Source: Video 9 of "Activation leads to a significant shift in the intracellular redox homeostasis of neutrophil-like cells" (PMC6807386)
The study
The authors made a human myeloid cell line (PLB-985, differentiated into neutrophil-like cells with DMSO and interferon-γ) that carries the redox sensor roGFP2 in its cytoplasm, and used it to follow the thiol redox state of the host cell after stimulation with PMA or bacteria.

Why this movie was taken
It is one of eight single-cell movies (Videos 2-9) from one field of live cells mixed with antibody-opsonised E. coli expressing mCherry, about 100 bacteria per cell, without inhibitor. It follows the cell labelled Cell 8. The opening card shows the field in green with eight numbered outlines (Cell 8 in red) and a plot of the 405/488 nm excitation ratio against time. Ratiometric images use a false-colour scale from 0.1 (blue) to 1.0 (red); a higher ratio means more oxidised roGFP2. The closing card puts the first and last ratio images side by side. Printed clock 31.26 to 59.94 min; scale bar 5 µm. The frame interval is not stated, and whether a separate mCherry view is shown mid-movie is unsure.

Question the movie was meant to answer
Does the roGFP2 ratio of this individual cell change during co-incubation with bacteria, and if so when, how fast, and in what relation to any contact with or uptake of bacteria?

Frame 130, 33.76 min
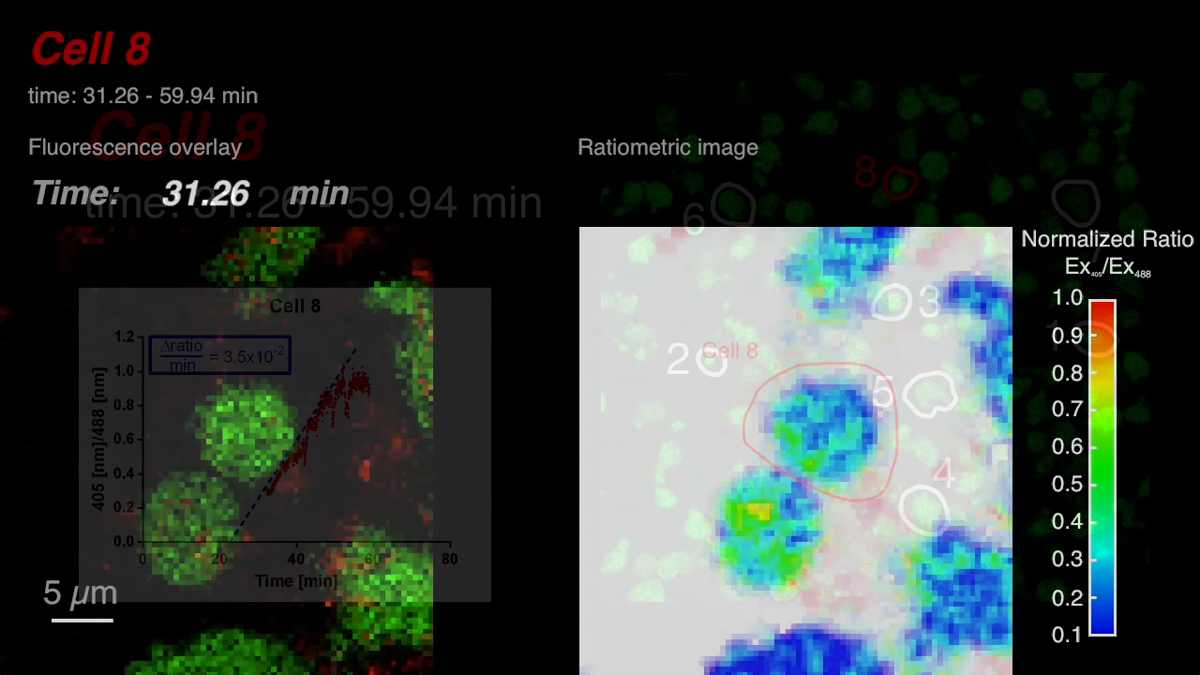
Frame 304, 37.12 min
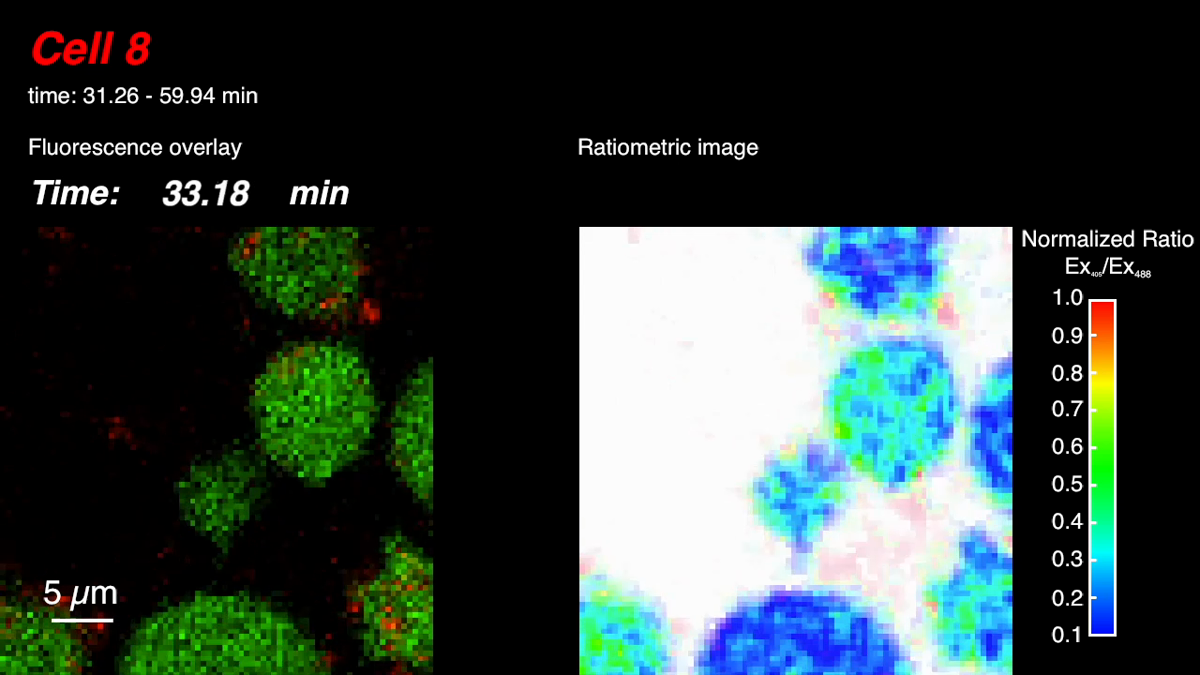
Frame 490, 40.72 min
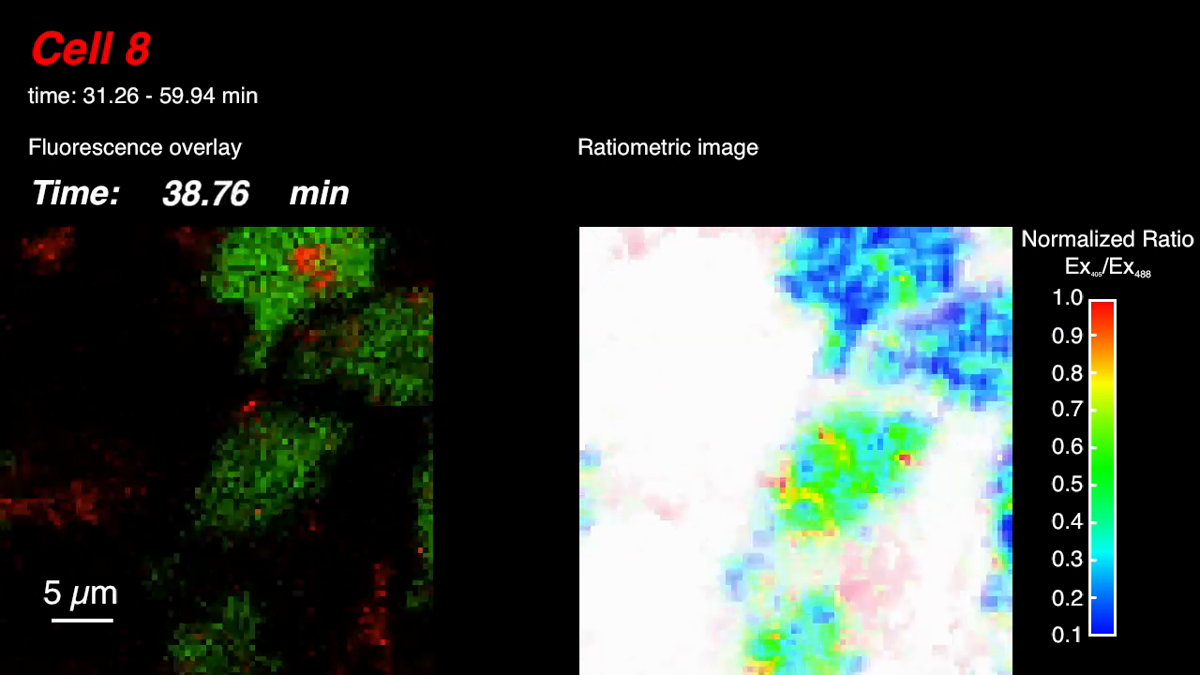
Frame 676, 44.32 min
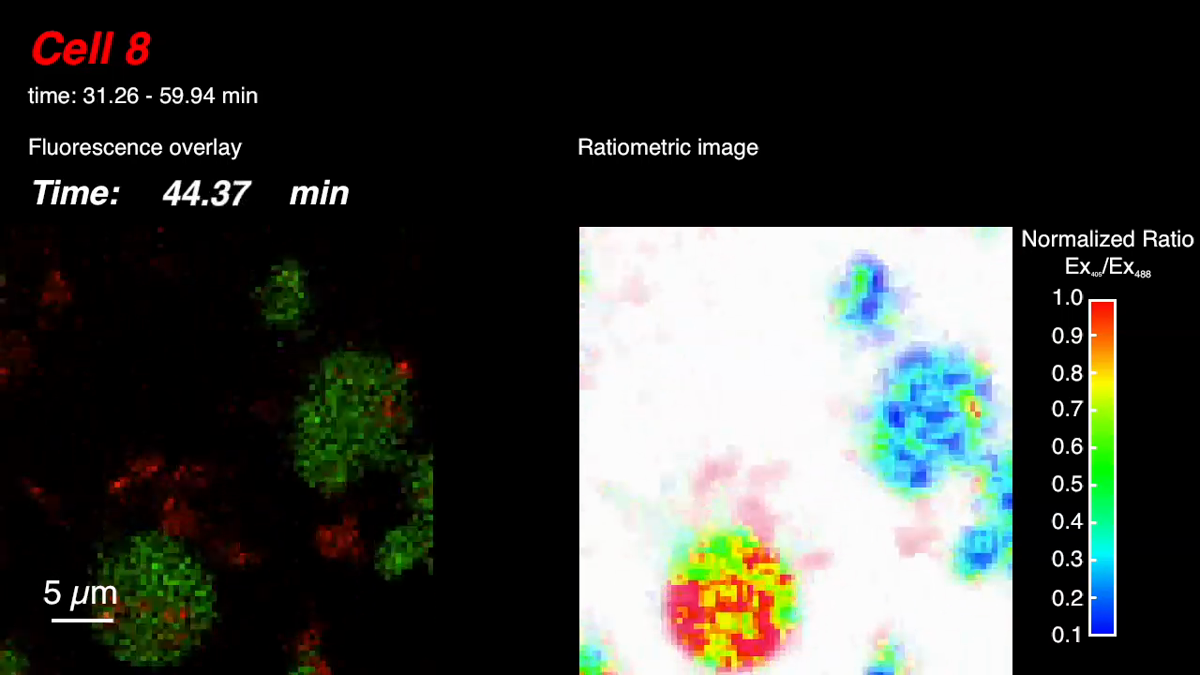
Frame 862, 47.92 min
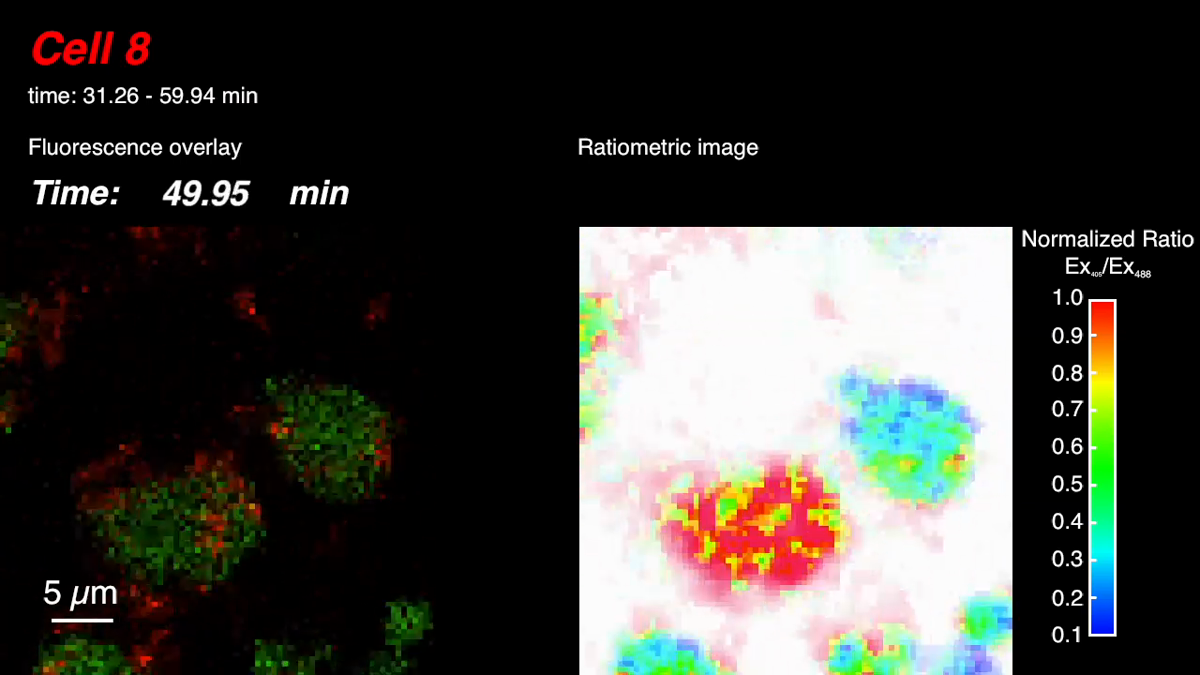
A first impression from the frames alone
A cup-like notch beside an mCherry spot appears as the paused oxidation restarts. Seen: an mCherry cluster touches Cell 8's upper margin at 38.76 min. At 39.33 min a spot lies within the profile, next to a dark indentation with a side lobe projecting around it. The ratio leaves its 0.5 pause at about this time and enters its fastest rise, about 0.09 per minute. The notes record the overlap but not the indentation. Inference: this may be a phagocytic cup and a NOX2 burst adding to an earlier stimulus. Against it, at 40.59 min a cluster lies outside the cell's tip, so the bacterium may have been released or never engulfed.

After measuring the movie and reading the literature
Cell-edge notch near bacteria, oxidation link unproven
A brief dent really appears in this immune cell's outline near fluorescent bacteria about when its oxidation speeds up again, but no bacterium can be followed into the dent, and across three cells only 5 of 19 new bacterial overlaps were followed by faster oxidation.

First, what could not be done: there is no z-stack, no outside-only bacterial stain and no actin marker, so neither uptake nor a cup can be shown, and the cause of the restart is untested.

What is seen, in one cell and one event: at 39.24-39.33 min a lobe stands to the right of Cell 8 with a dark gap, and a red spot lies inside the body. The displayed ratio slips by 0.036 per minute from 37.0 to 39.1 min, then climbs by 0.089 per minute until 41.35 min. Neighbours stay near 0.25-0.33 and frames of equal section area keep the rise, so focus alone does not make it. It is the steepest 1.5-minute stretch of the whole-cell trace, although the 1-minute core slope peaks later, at 44.55 min.

The cup story is not borne out. The cluster touching the upper margin at 38.61-39.06 min stays outside and moves off. A different spot already lay inside at 38.6-38.7 min, and a third cluster sits outside at the notch. The lobe first appears as a detached patch, joined a frame later while the visible section nearly doubles: a protrusion or depth shift is the likely reason (inference). The fitted turn, 38.6-39.0 min, precedes the notch.

Counts: faster oxidation followed 5 of 19 overlap onsets in three cells (3 of 8, 1 of 5, 1 of 6), with no mean effect in any. One neighbour with a much larger red cluster within its outline reads 0.21-0.24 over 38.61-39.78 min.

Against my reading: contact with the margin cluster does fall in the same interval as the turn. The onsets at 38.52 and 39.24 min have the largest gains of Cell 8's eight (+0.173, +0.068). Overlap is not uptake, and 19 onsets are few. The neighbour may simply not respond. If the authors' card runs about 2.25 min late against the clock, its steep phase (42.0-43.3 min) falls just after the notch, as the first reader thought; on its own axis it falls almost three minutes later. The offset is uncertain.

The pause is plotted in Fig. 4I, and the paper attributes oxidation to phagocytosis without timing uptake. Bacterial sensors oxidise within seconds of uptake and NOX2 gathers after phagosome closure, so a cup is plausible biology. I put coincidence of notch and restart at about 70% and a true cup at about 15%, for this event only.

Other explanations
1. True phagocytic cup with a new NOX2 burst (about 15%). For: lobe, outside cluster in the notch, contact in the same half minute as the turn, antibody-coated bacteria, steep rise just after. Against: the touching cluster leaves, a spot was inside before the notch, 14 of 19 onsets show no gain, neighbour stays reduced. No outside-only stain, so not excluded.
2. Uptake elsewhere or out of plane, unrelated to this notch, drives the restart (part of the 70%; untested).
3. The depth of the pause and the exact start are optical (about 30%, can coexist). For: section halves at 38.8-39.1 min and doubles by 39.24 min, ratio steps by about 0.05 between 39.06 and 39.15 min. Against: area-matched rise, steady neighbours, the card's own pause, weak correlation of ratio and area steps (-0.28).
4. The lobe is a separate cell or fragment (about 20%, can coexist). For: detached patch at 39.15 min, bluer tip at 39.33 min. Against: it merges smoothly and mostly has Cell 8's ratio.

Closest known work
Nearest: PMC6807386 (opened), the same cell and trace; it links oxidation to phagocytosis without timing single uptake events. PMC5839695 (opened, passages): same cell line and E. coli, but the sensor is in the bacterium, which oxidises within seconds of uptake. PMC7751761 (opened, passages): GFP-NOX2 in PLB-985 cells increases at the phagosome after closure; no cytosolic redox. PMC3660327 (abstract only): p47phox-roGFP NOX reporter. Left as new: only the unexplained closeness in time of one notch and one restart, not an established finding.

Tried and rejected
First multi-movie tracking returned no output; re-run singly. Cell 1 track jumped to merged cells after frame 685, so only 0.3-12.8 min was used. Solidity does not single out the visible notch (0.91-0.93, median 0.89), so it failed as a notch detector and its lack of correlation with slope is not evidence. Card-to-clock offset by slope correlation was ambiguous. Green speckle enters the red channel, so 'bright spot in 92% of frames' is an upper bound. The scale-bar label was picked up as blobs and ignored. My earlier statement that this is not the fastest rise was dropped: checks largely support the first reader. The earlier label 'artefact' was also dropped, since notch and rise are both real and only their causal link is unsupported.

